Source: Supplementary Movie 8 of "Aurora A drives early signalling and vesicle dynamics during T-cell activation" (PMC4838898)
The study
The authors block Aurora A with the inhibitor MLN8237, or delete its gene, in human or mouse T cells, and examine microtubules, vesicles, actin and signalling when the T-cell receptor is stimulated.

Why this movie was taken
It is the inhibitor-treated half of a pair; Movie 7 is the control. A human Jurkat T cell expressing CD3ζ-mCherry (a T-cell receptor complex subunit, red) was treated with MLN8237 and settled on glass coated with stimulating anti-CD3/CD28 antibodies, which gives an immune synapse-like contact. TIRF imaging (561 nm laser, 200 nm penetrance) shows only fluorescence near the glass. Images every 100 ms; the printed clock runs from 0 to 60 s. Scale bar 4 µm. Main panel: Imaris rendering, with red spheres for detected vesicles and lines for their tracks, coloured by time (violet early, red late); tracks from the whole recording are already drawn in the first frame. The grey shape is presumably the cell. Inset, top right: red fluorescence image. No treatment label is printed; identification rests on the caption and file order.

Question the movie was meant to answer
How many CD3ζ vesicles are seen near the contact surface when Aurora A is inhibited, where are they, and how do they move?

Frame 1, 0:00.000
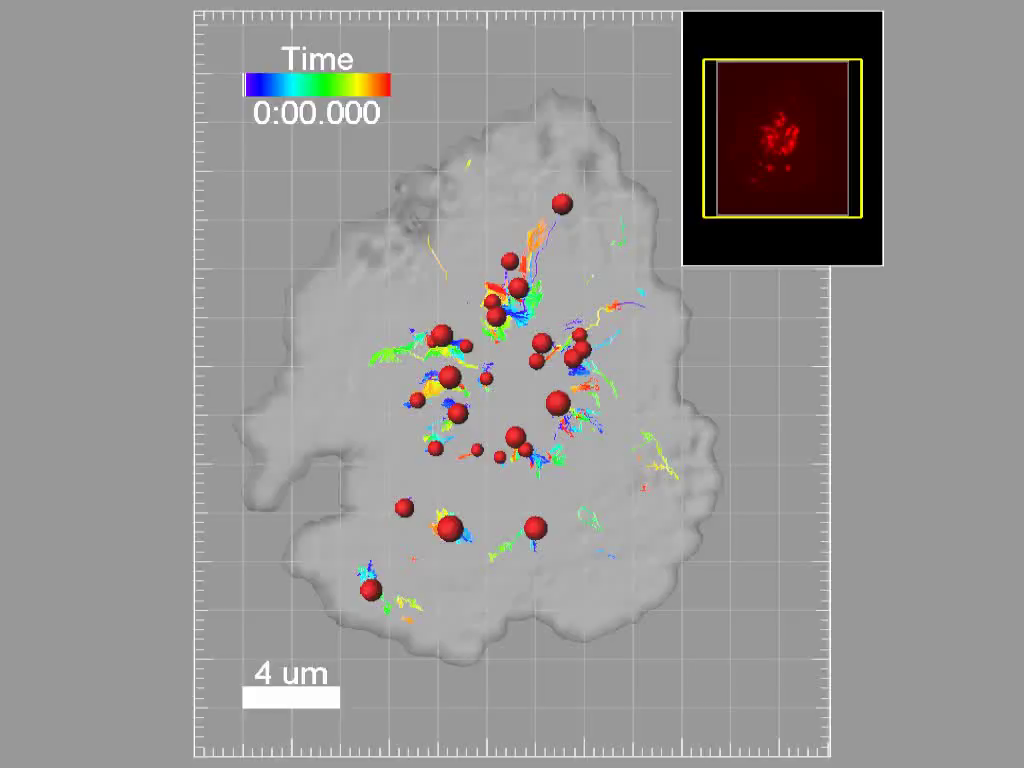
This Jurkat T cell has spread over anti-CD3/CD28 glass, which engages its receptors much as an antigen-presenting cell would. CD3ζ is the T-cell receptor subunit that carries much of the signal inward. Besides its surface pool, T cells keep CD3ζ in endosomal vesicles. In other work, the centrosome moves toward the synapse and microtubule motors carry such vesicles to and from it, supplying receptor and signalling molecules to the contact. The experiment asks whether that supply persists when MLN8237 blocks Aurora A, a kinase best known for organising centrosomes and spindles in mitosis.

The cell is already broadly spread, roughly 20 µm across with a lobed margin, so adhesion and spreading have occurred despite the drug. About 27 CD3ζ vesicles lie within TIRF range. Most form a loose ring around a vesicle-poor centre, and only a few sit farther out; the inset shows the same central cluster. This could reflect vesicles gathered around a centrosome or endosomal compartment near the contact, but neither is labelled. The pre-drawn tracks indicate that most vesicles will jiggle locally, as if tethered or confined, while a few take longer, straighter paths suggestive of motor transport. Whether the number or motion is reduced requires the control cell.

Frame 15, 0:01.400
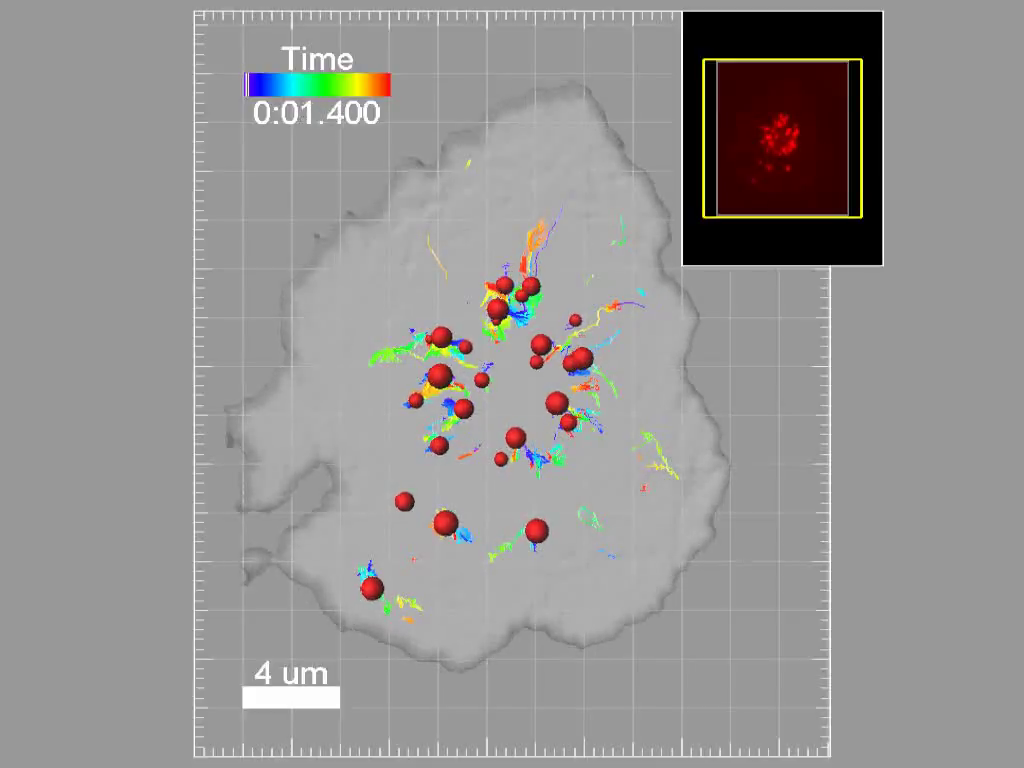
One CD3ζ vesicle makes a fast, directed run toward the cell centre. The outlying vesicle travels almost continuously inward for about 3.7 µm in 1.4 s, roughly 2.6 µm/s, and reaches the upper cluster of the central ring. Diffusion would rarely carry a vesicle so far and so straight. The speed suits dynein pulling cargo along a microtubule toward its minus end, probably near the centrosome, although neither is labelled. A second, small vesicle near the upper right margin makes a briefer inward dash, about 0.65 µm between 0.4 and 0.6 s (near 3 µm/s), and is then lost from TIRF range, so its destination is unseen. If this is the MLN8237-treated cell, the drug has not abolished inward transport.

Most other vesicles shift by less than about half a micrometre, as expected for cargo that is tethered, crowded or paused. The ring persists with about 26 vesicles detected. A few small ones appear or vanish, which could mean movement through the TIRF layer, fusion, or merely detection near threshold.

The lobed margin described earlier should not be read closely: its details change within 0.2 s, too fast for actin-driven protrusion, so they probably reflect surface rendering.

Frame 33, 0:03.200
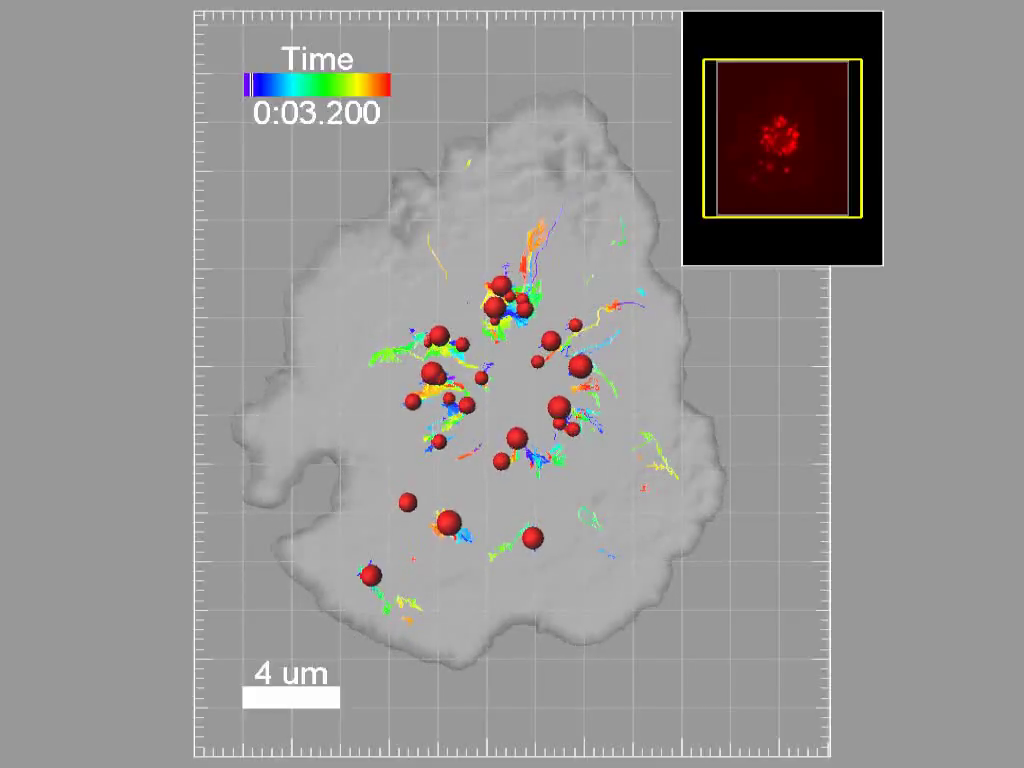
Over these 1.8 s, the CD3ζ vesicles mostly hold position, and no fast run follows the one described earlier. A vesicle at the inner end of that straight path, probably the same one, creeps about 0.9 µm farther toward the cell centre, averaging roughly 0.5 µm/s. It may be pausing between motor pulls or pushing into a crowded region rich in other cargo; either fits a microtubule-driven run that slows on arrival.

Most of the remaining vesicles wander by half a micrometre or less, including the outermost one, which drifts slightly inward. The ring therefore neither collapses into its vesicle-poor centre nor disperses, which suggests local tethering or confinement. About 29 vesicles are detected, but small ones come and go and close neighbours merge and split between frames, so this is not evidence of delivery or fusion. If this cell received MLN8237, CD3ζ cargo still gathers near the contact; mostly local motion alone cannot show a transport defect without the control.

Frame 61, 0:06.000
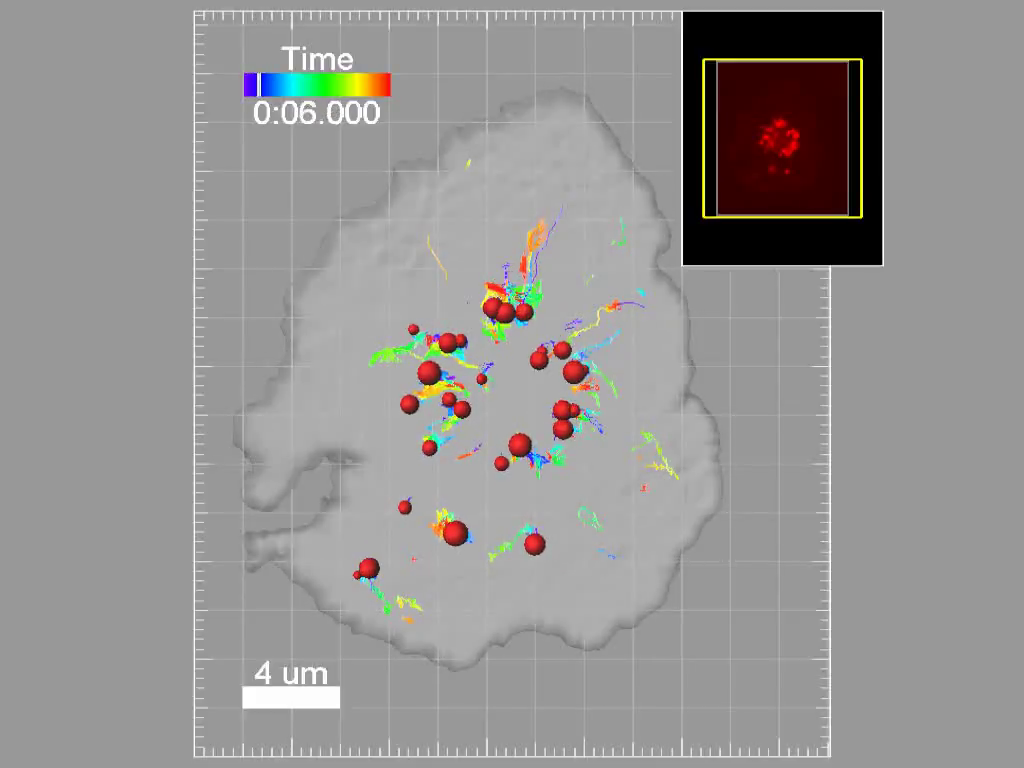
The CD3ζ vesicles stay held around the centre for another 2.8 s, with no fast run among them. Most end within about half a micrometre of where they began, and the vesicle-poor centre stays open, so the ring outlasts the individual vesicles that come and go. About 27 are detected, which gives no sign of net loss or gain.

What changes more is apparent closeness to the glass. The outermost vesicle drops out of detection near 5.2 s and is back in nearly the same place by 5.6 s, so it was probably never lost; it may have bobbed out of the TIRF layer or dimmed below threshold. Another outlying vesicle shrinks steadily while barely moving, and its spot fades in the fluorescence image. It is probably rising from the contact, although bleaching or cargo loss would look similar. One vesicle at the ring's upper edge disappears by 4.0 s, and a small one is detected at its left edge from about 5.2 s. Neither shows fusion or delivery, since no flash or spread of CD3ζ is resolved.

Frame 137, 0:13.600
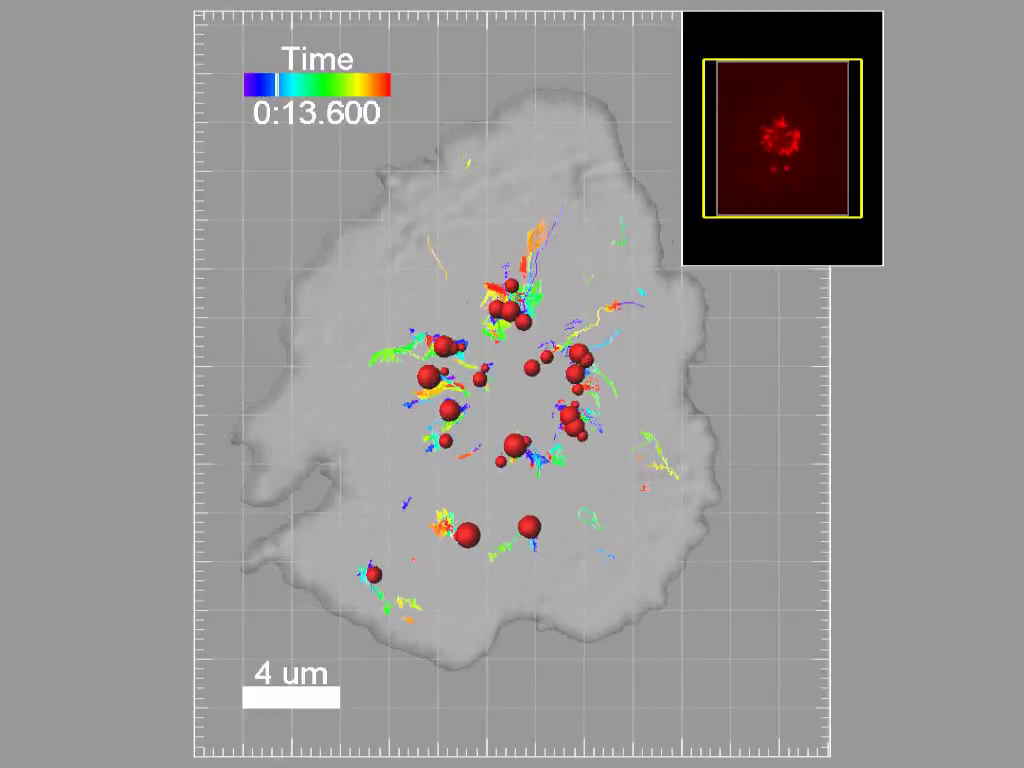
The cell keeps most of its CD3ζ vesicles corralled in the same ring for another 7.6 s, again with no long directed run. About 28 are detected, and the inset also shows an open centre. A ring that outlasts its members probably reflects something that excludes or lifts vesicles from the middle, perhaps the centrosome or an organelle, but neither is labelled.

At the ring's edges and beyond, vesicles come and go from TIRF range. The outlying vesicle that was shrinking is undetected from 7.2 s on, consistent with leaving the contact, although bleaching remains possible. The outermost one is missing at 7.2 and 8.4 s and back near the same spot by 9.8 s, suggesting it stays tethered while moving in depth or hovering near threshold. Another vesicle is missing around 7.2 s, then creeps about 0.8 µm inward overall. At roughly 0.1 µm/s, this is far slower than the early run and fits drag or confined wandering better than sustained motor transport. A vesicle near the ring's lower edge is detected from 7.2 s to about 13 s, shrinking at the end, and is then lost without evident fusion. A small one is seen far out on the lower right at 12.4–13.0 s with no path leading to it, so it probably dipped briefly into range.

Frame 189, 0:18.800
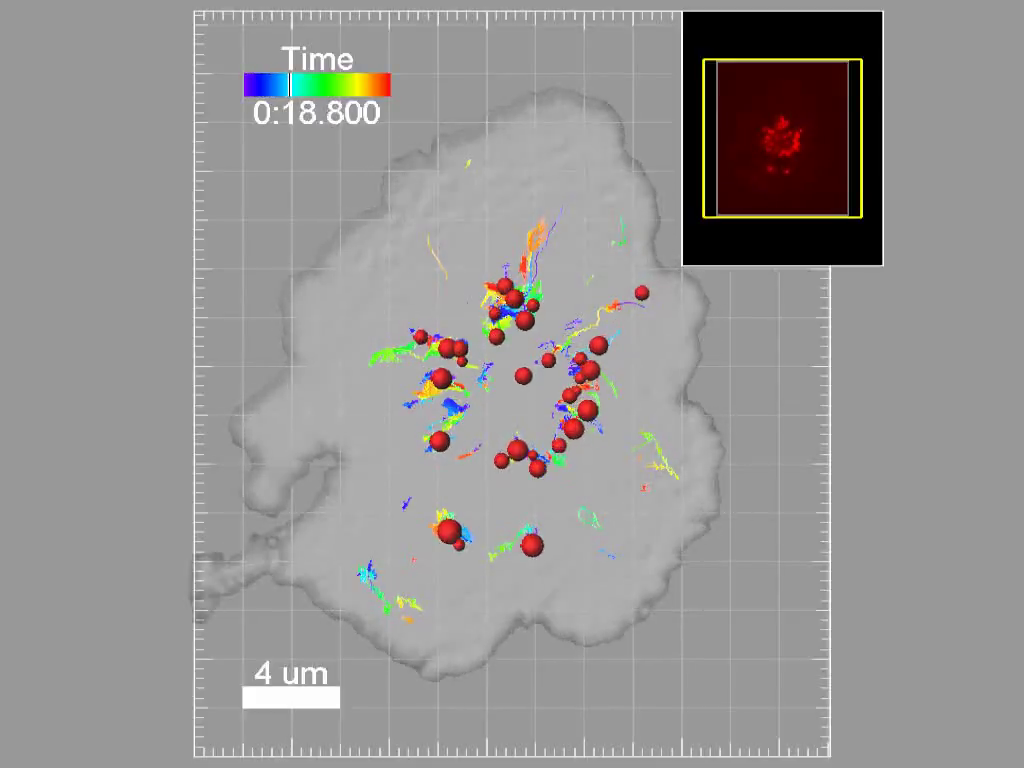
One CD3ζ vesicle makes a fast two-way trip along nearly the same line as the early run. It emerges from the outer edge of the upper cluster at 14.2 s and moves about 1.3 µm toward the margin by 15.0 s, the first micrometre in only 0.4 s (near 2.5 µm/s). It then returns about 1.7 µm by 15.8 s, roughly 2 µm/s, and blends with the cluster. Its spot grows on the way out and shrinks on the way back, so it probably lay closest to the glass at the turn. So quick a reversal on one line suggests cargo switching from kinesin to dynein, perhaps on a single microtubule, although neither motor nor track is labelled.

A second vesicle, on the ring's upper right flank, makes a slower excursion. It moves about 1.9 µm toward the margin by 17.2 s, at roughly 0.5 µm/s, then turns back and covers about 1 µm by 18.8 s; here tethered drift could look similar. If the cell is drug-treated, motion in both directions persists.

Elsewhere vesicles mostly exchange with the TIRF layer. One appears near the margin at 16.2 s, is missing at 17.2 s and returns; no inward or outward path led to it, so it probably rose or sank into range. The outermost vesicle again disappears and returns, then is lost by 18.8 s. About 31 vesicles are detected, within the usual fluctuation, so this does not show net delivery.

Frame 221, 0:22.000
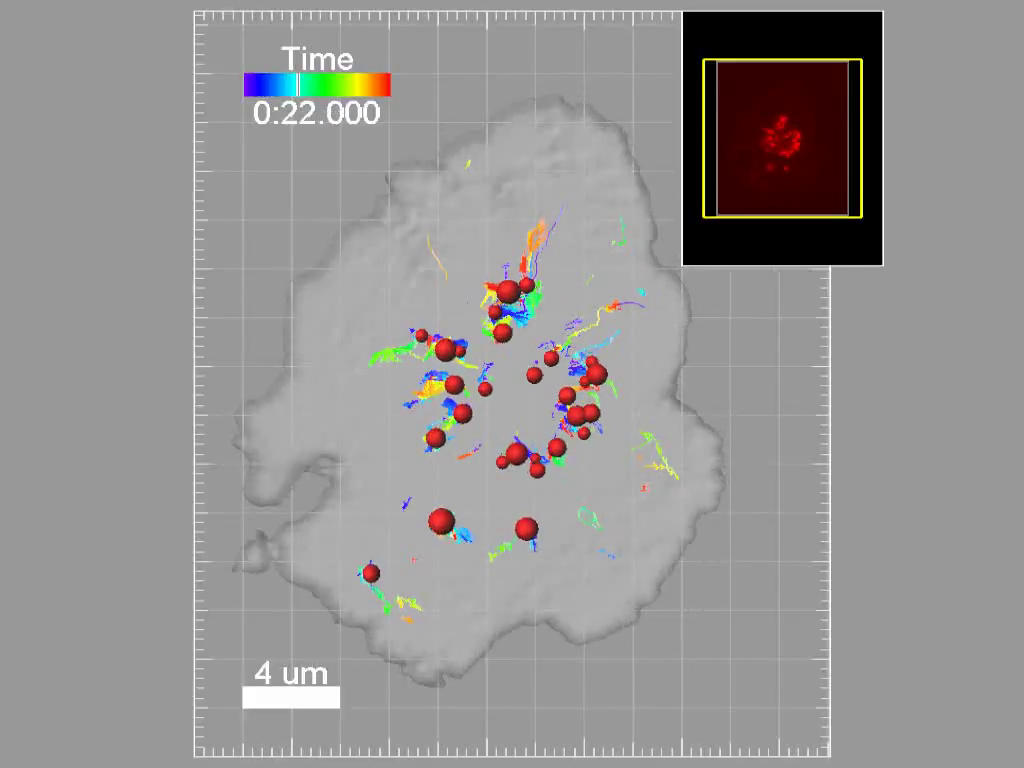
The CD3ζ vesicle on the slower two-way excursion, on the upper right flank, goes back into the ring. It covers about 0.7 µm inward by 19.2 s, near 1.7 µm/s, then blends with its neighbours by 20.0 s and can no longer be told apart. Its quick return to a crowded edge fits dynein-driven retrieval to where most cargo collects better than passive drift does, although microtubules are not labelled. One of the two vesicles below the ring also moves toward it, about 0.7 µm by 20.0 s, then stalls. This resembles a short motor pull followed by tethering or a pause, though confined drift could look similar.

The outermost vesicle is back near its old site by 20.0 s and stays, again favouring a tether over departure. The vesicle near the opposite margin is lost by 21.6 s without visible lateral travel or a fusion flash. The upper cluster thins, while small vesicles are detected on the ring's inner left flank. About 28 remain in range, so exchange roughly balances.

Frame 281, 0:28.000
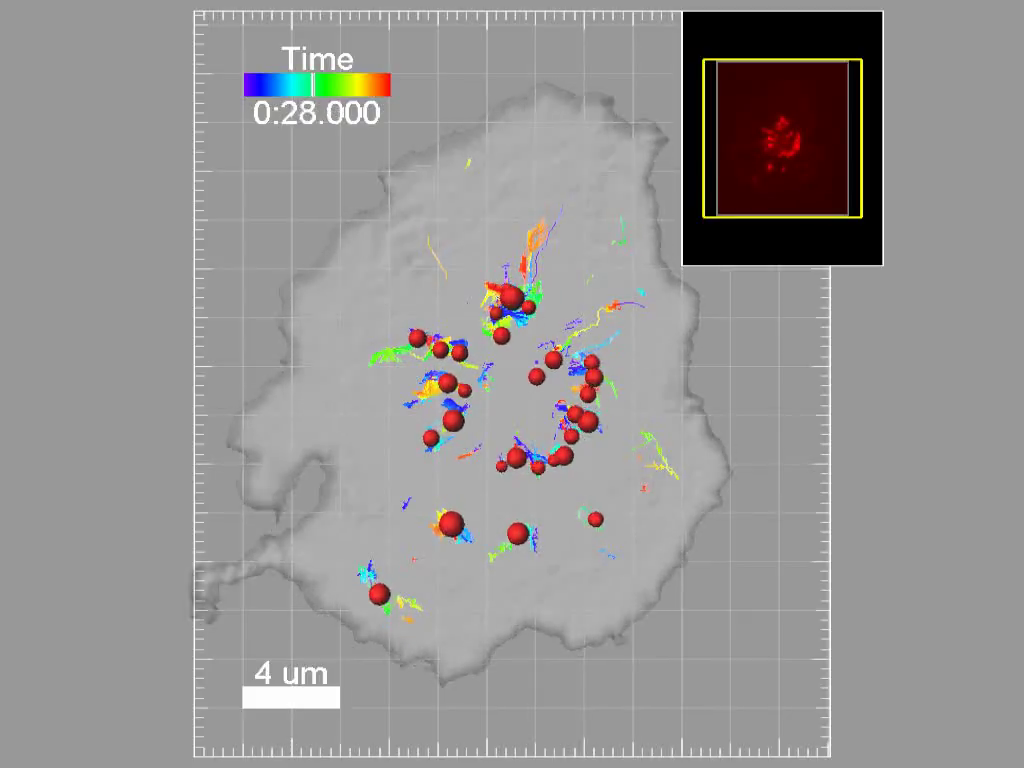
The outermost CD3ζ vesicle now leaves the site it has kept returning to. After lingering there through 26.0 s, it shifts about 1.1 µm by 27.0 s and stays at the new position. It travels more along the cell margin than toward or away from the centre. Release from a tether followed by a short motor pull would fit, as would movement of whatever holds it, so the earlier tether looks reversible.

Between the ring and the margin, a small vesicle comes into range at 25.0 s, is missing at 26.0 s, then returns larger and slightly farther out. No path from the ring precedes it, so it probably descended toward the glass. One vesicle below the ring is repeatedly resolved as a close pair, then as one spot again, through this interval; overlapping cargoes explain this more simply than repeated fission and fusion.

The ring and its open centre persist, with about 28 vesicles detected: cargo exchanges locally without net gain.

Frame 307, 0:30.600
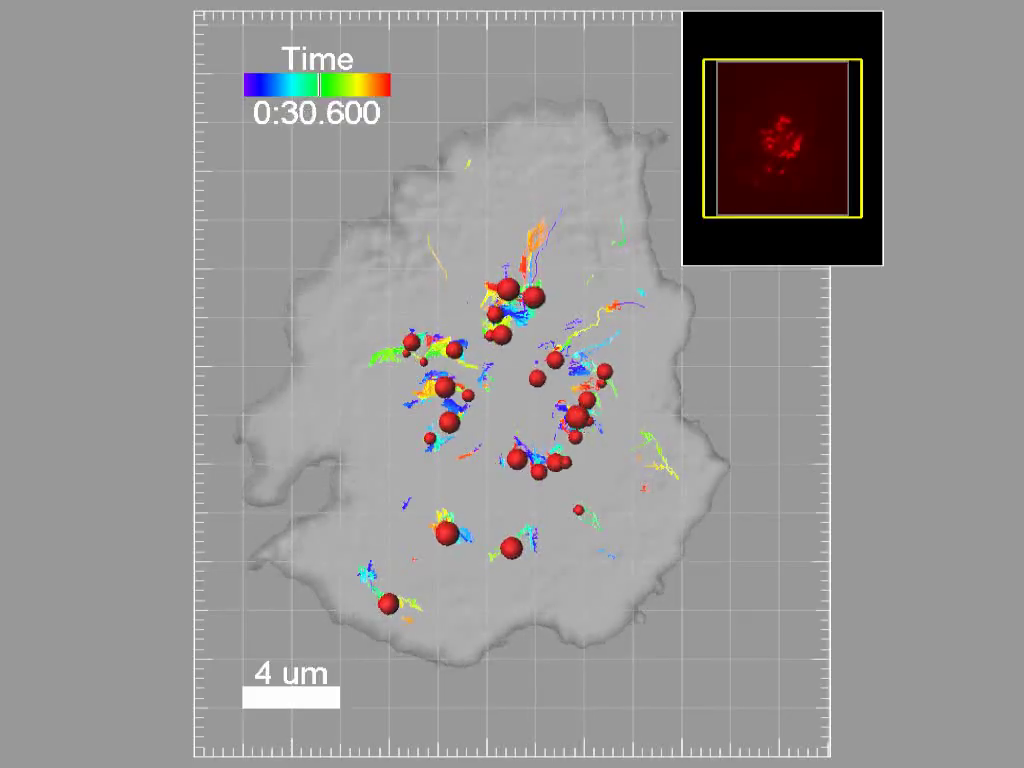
The CD3ζ vesicles outside the ring start to move after more than a second of near stillness, and they go different ways. From 29.6 s, the small vesicle between the ring and the margin moves about 0.8 µm inward in 1 s while its spot shrinks. A short dynein pull that also lifts it from the glass would fit. Over the same second, one vesicle below the ring moves about 0.6 µm outward, and the outermost shifts about 0.5 µm farther along the margin. Their differing directions, beside a nearly stationary ring, argue against whole-cell drift and favour local pulls or shifting tethers.

A vesicle is detected near the upper margin only at 29.6–29.8 s, so it may have briefly dipped into TIRF range or crossed threshold. One on the ring's outer flank is missing from 29.2 to 30.4 s, then returns smaller at its old site. About 29 are detected, again without clear net delivery.

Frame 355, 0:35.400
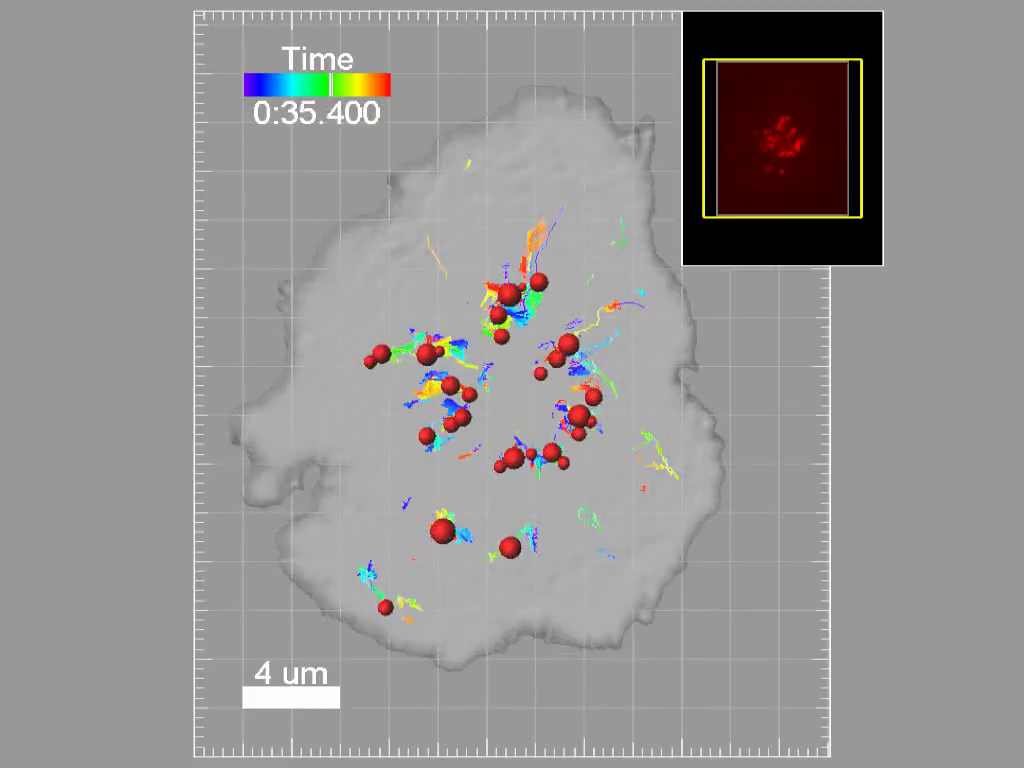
The CD3ζ vesicles now make short outward moves from the ring. On the left flank, one shifts about 1.3 µm toward the margin, covering roughly half that distance in the first 0.8 s and then creeping outward until 35.4 s. A brief kinesin pull followed by drag could explain this, but neighbours overlap at the start, so its first step may be an identity switch.

On the upper right flank, a single spot becomes two by 33.6 s: the larger lies about 0.7 µm outward and a smaller one sits at the old site. This could be two overlapping vesicles separating, or fission.

The small vesicle that had been moving inward while shrinking is undetected from 30.8 s on, supporting lift from the glass, although bleaching remains possible. Near the upper margin, close to where one showed at 29.6 s, a vesicle flickers in and out of detection from 31.0 to 33.4 s with little lateral movement. It behaves like tethered cargo hovering near the edge of TIRF range, not like a passing one. About 29 vesicles are detected and the centre stays open: local redistribution, not net delivery.

